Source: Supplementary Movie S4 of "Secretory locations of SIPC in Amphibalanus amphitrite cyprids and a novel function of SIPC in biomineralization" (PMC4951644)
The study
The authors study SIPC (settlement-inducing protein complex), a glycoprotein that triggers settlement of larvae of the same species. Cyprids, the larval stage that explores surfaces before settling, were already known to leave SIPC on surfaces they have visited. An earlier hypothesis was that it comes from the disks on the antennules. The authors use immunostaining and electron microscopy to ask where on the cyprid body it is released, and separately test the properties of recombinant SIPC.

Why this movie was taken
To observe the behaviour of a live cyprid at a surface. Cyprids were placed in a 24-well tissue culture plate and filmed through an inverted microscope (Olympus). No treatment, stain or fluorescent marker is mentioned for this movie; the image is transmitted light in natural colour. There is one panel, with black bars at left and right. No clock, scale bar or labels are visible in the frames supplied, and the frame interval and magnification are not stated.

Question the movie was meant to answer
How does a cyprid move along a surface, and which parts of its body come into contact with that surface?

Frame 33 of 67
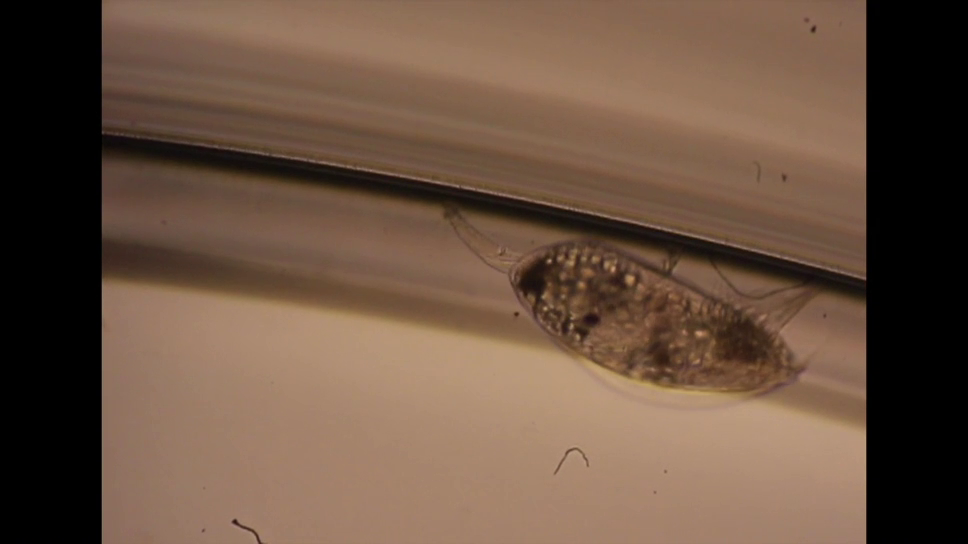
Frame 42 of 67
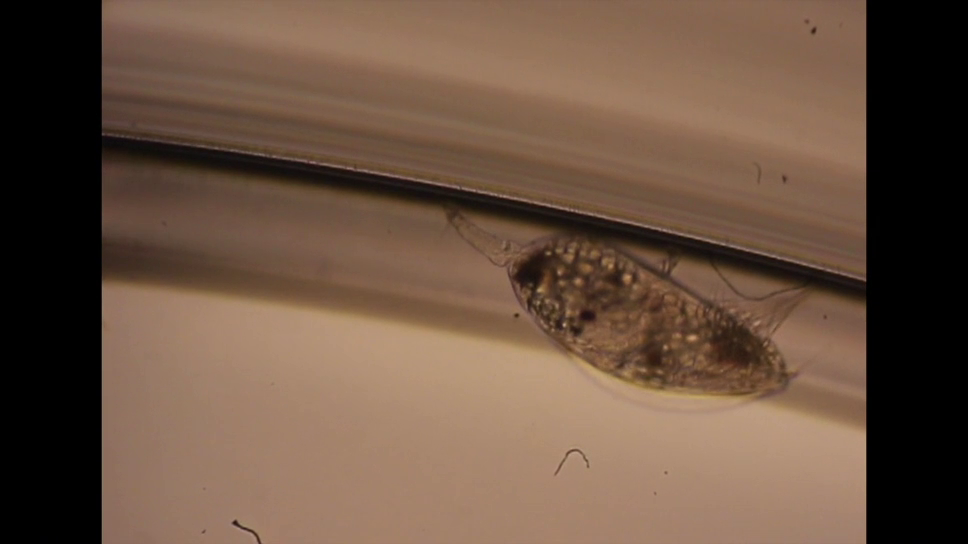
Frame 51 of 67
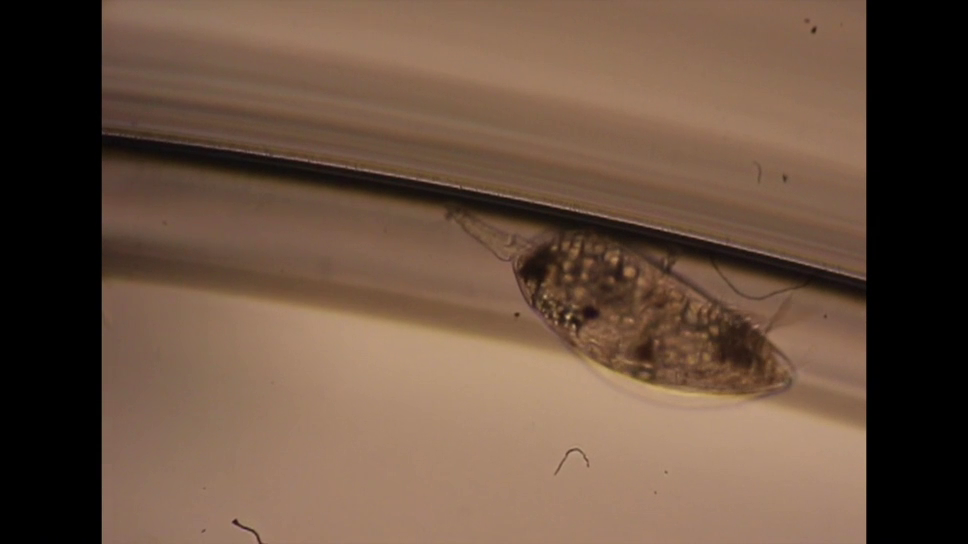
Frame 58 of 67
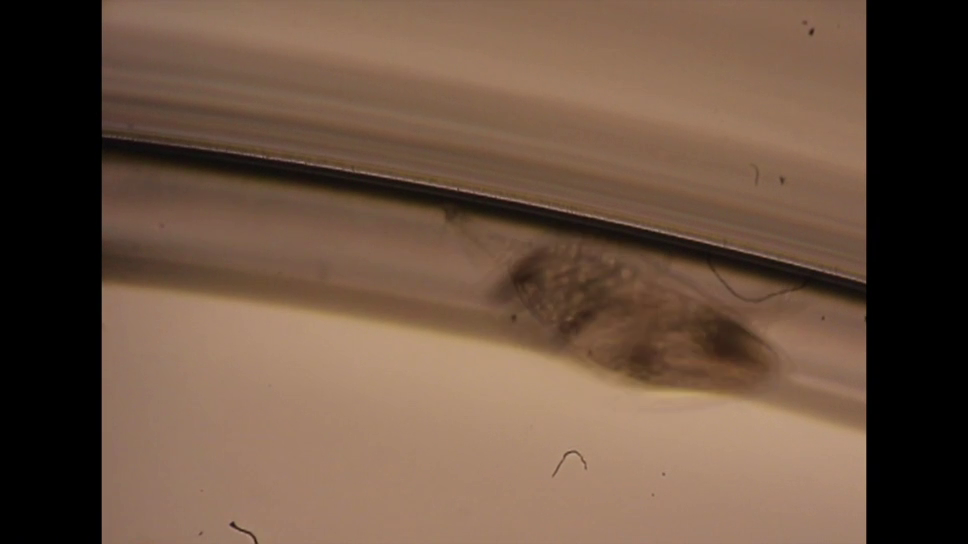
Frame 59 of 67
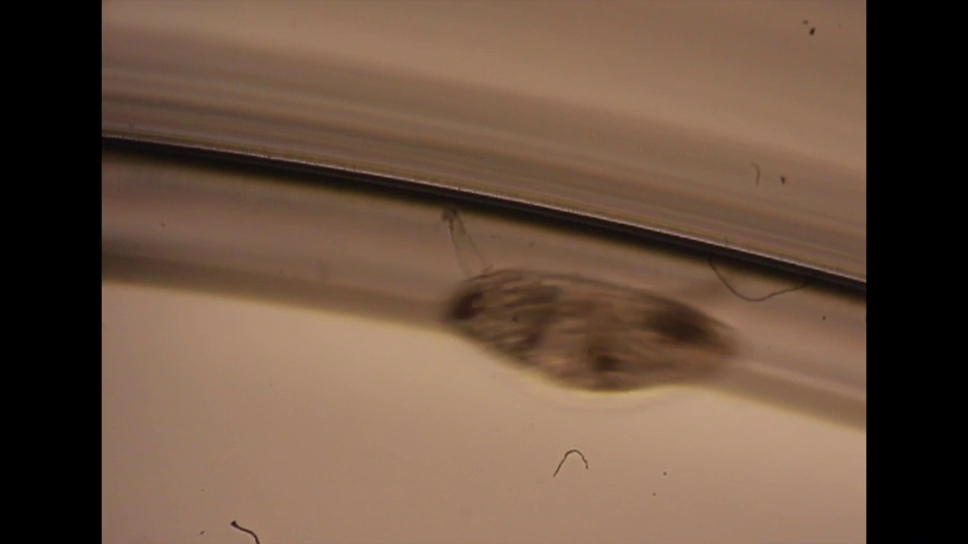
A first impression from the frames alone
The front of the carapace is drawn to the wall and held there while both antennules stay planted. Seen: the gap between the anterior ventral margin and the wall, clear up to about frame 31, closes by frames 34-36 and stays closed until the step begins at frame 58. No limb stroke accompanies the approach, and the leading antennule shortens and bends. Inference: the larva may actively press this region to the surface, giving a third possible deposition site between the two antennular footprints. Frontal horn pores are known to open near this end of cyprids but are not resolved here. Touch cannot be separated from projection against the dark wall edge.

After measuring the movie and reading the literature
Larva lowers its front underside toward the wall
In one filmed event, a barnacle larva gripping a wall with both feelers tipped its front underside up to the wall and kept it there until its next step, which is the behaviour the authors published this movie to show.

First, what could not be shown. Physical touch cannot be tested in this movie: the wall is a dark band and even planted antennule tips fade into it. Nothing shows pressing force or secretion. There is one larva, one sustained closure and one step, and none of the other three movies contains a larva.

A cyprid walks on two antennules that grip the surface. Here the larva stands on a well wall with one antennule ahead and one beneath it. The reader's motion is real. With the wall refitted in every frame, the body's front ventral margin lies 19 px from the wall line at frame 31, reaches 10 px at 34, and sits at the measurement floor in all 23 frames from 35 to 57; the gap reopens at 58-59. Image drift is at most 2.3 px. Both antennule tips stay planted, and independent landmarks show the leading antennule's chord falling from 88 to 74 px by frame 40, with a bend appearing at its base. No limb stroke was seen in the frames viewed.

Several results narrow the account. The margin also came close, blurred, at frames 1-2, 6-7 and 29, and none of these led to a step. At frames 1-7 the antennule was still long, and during the hold it partly lengthens again and the body rotates back while the gap stays closed. So a pull by the leading antennule fits this approach but is untested as the cause. A second approach at 44-46, which I first believed, is withdrawn: it measures 2.4 px directly, while a dust control drifted up to 4.2 px in the same chained registration.

The best reading is the ordinary exploratory posture, in which pitching on the antennules brings the front underside to or very near the surface. Overlap without touch remains the main rival.

This is what the movie was published to show. Its legend says the ventral area of the frontal horn holes could touch the surface. The Discussion says it touched frequently, credits Lagersson and Hoeg, and proposes that the pores might deposit SIPC. Figure S8 places the pores on this margin; Figures 1 and 2 show SIPC in the pores and in deposits. The 'third deposition site' is therefore the paper's own hypothesis. Other open papers read in passages concern antennules or behaviour classes. What is left is a timing trace of one event, without a clock: a small refinement.

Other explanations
(1) Close approach or tilt with overlap in projection but no touch: about 25%. For: outline overlaps the wall's dark band, depth and focus change. Against: body truly shifts and rotates. Not excluded. (2) Active pressing for secretion, beyond walking posture: under 5%; nothing in the pixels shows force or secretion. (3) Drift, focus or splice artefact: rejected; wall refitted per frame, and unchained dust and wall shifts are at most 2.3 px against an 11 px loss of gap. (4) Thoracic limbs push the front down: no stroke seen in frames viewed 32-44, limbs folded and rear setal fan still present; a passive prop by those setae is untested.

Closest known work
Nearest, opened by passages: PMC4951644, the source: same movie, same contact, same deposition hypothesis; left over is only a frame-by-frame gap and antennule trace of one event. Lagersson & Hoeg: cited there for the same contact; not found in the searches, not read. PMC3708932 (opened by passages): antennular disc attachment and detachment in walking cyprids; no carapace contact in passages read. PMC5378130 (opened by passages): exploration classes and side-view postures; no carapace contact in passages read. PMC5361150 (opened by passages): Octolasmis temporary adhesive glands; no frontal horn match. PMC3364257 (opened by passages): post-cementation metamorphosis, a later stage.

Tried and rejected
Second approach stage at 44-46, kept in my first draft: withdrawn, 2.4 px by direct registration against control drift up to 4.2 px. Arrest at a fixed distance as evidence of touch: dropped as a test; direct 46 to 57 gives 6.3 to 6.6 px but NCC only 0.75. Chord from the rigid chain: replaced by independent templates. Eye-to-wall distance: same direction (98.5 at 31, 85.8 at 46, 88.5 at 55) but mixes in rotation. Detail inside the dark band: cannot separate touch from overlap. Limb-region difference: confounded.

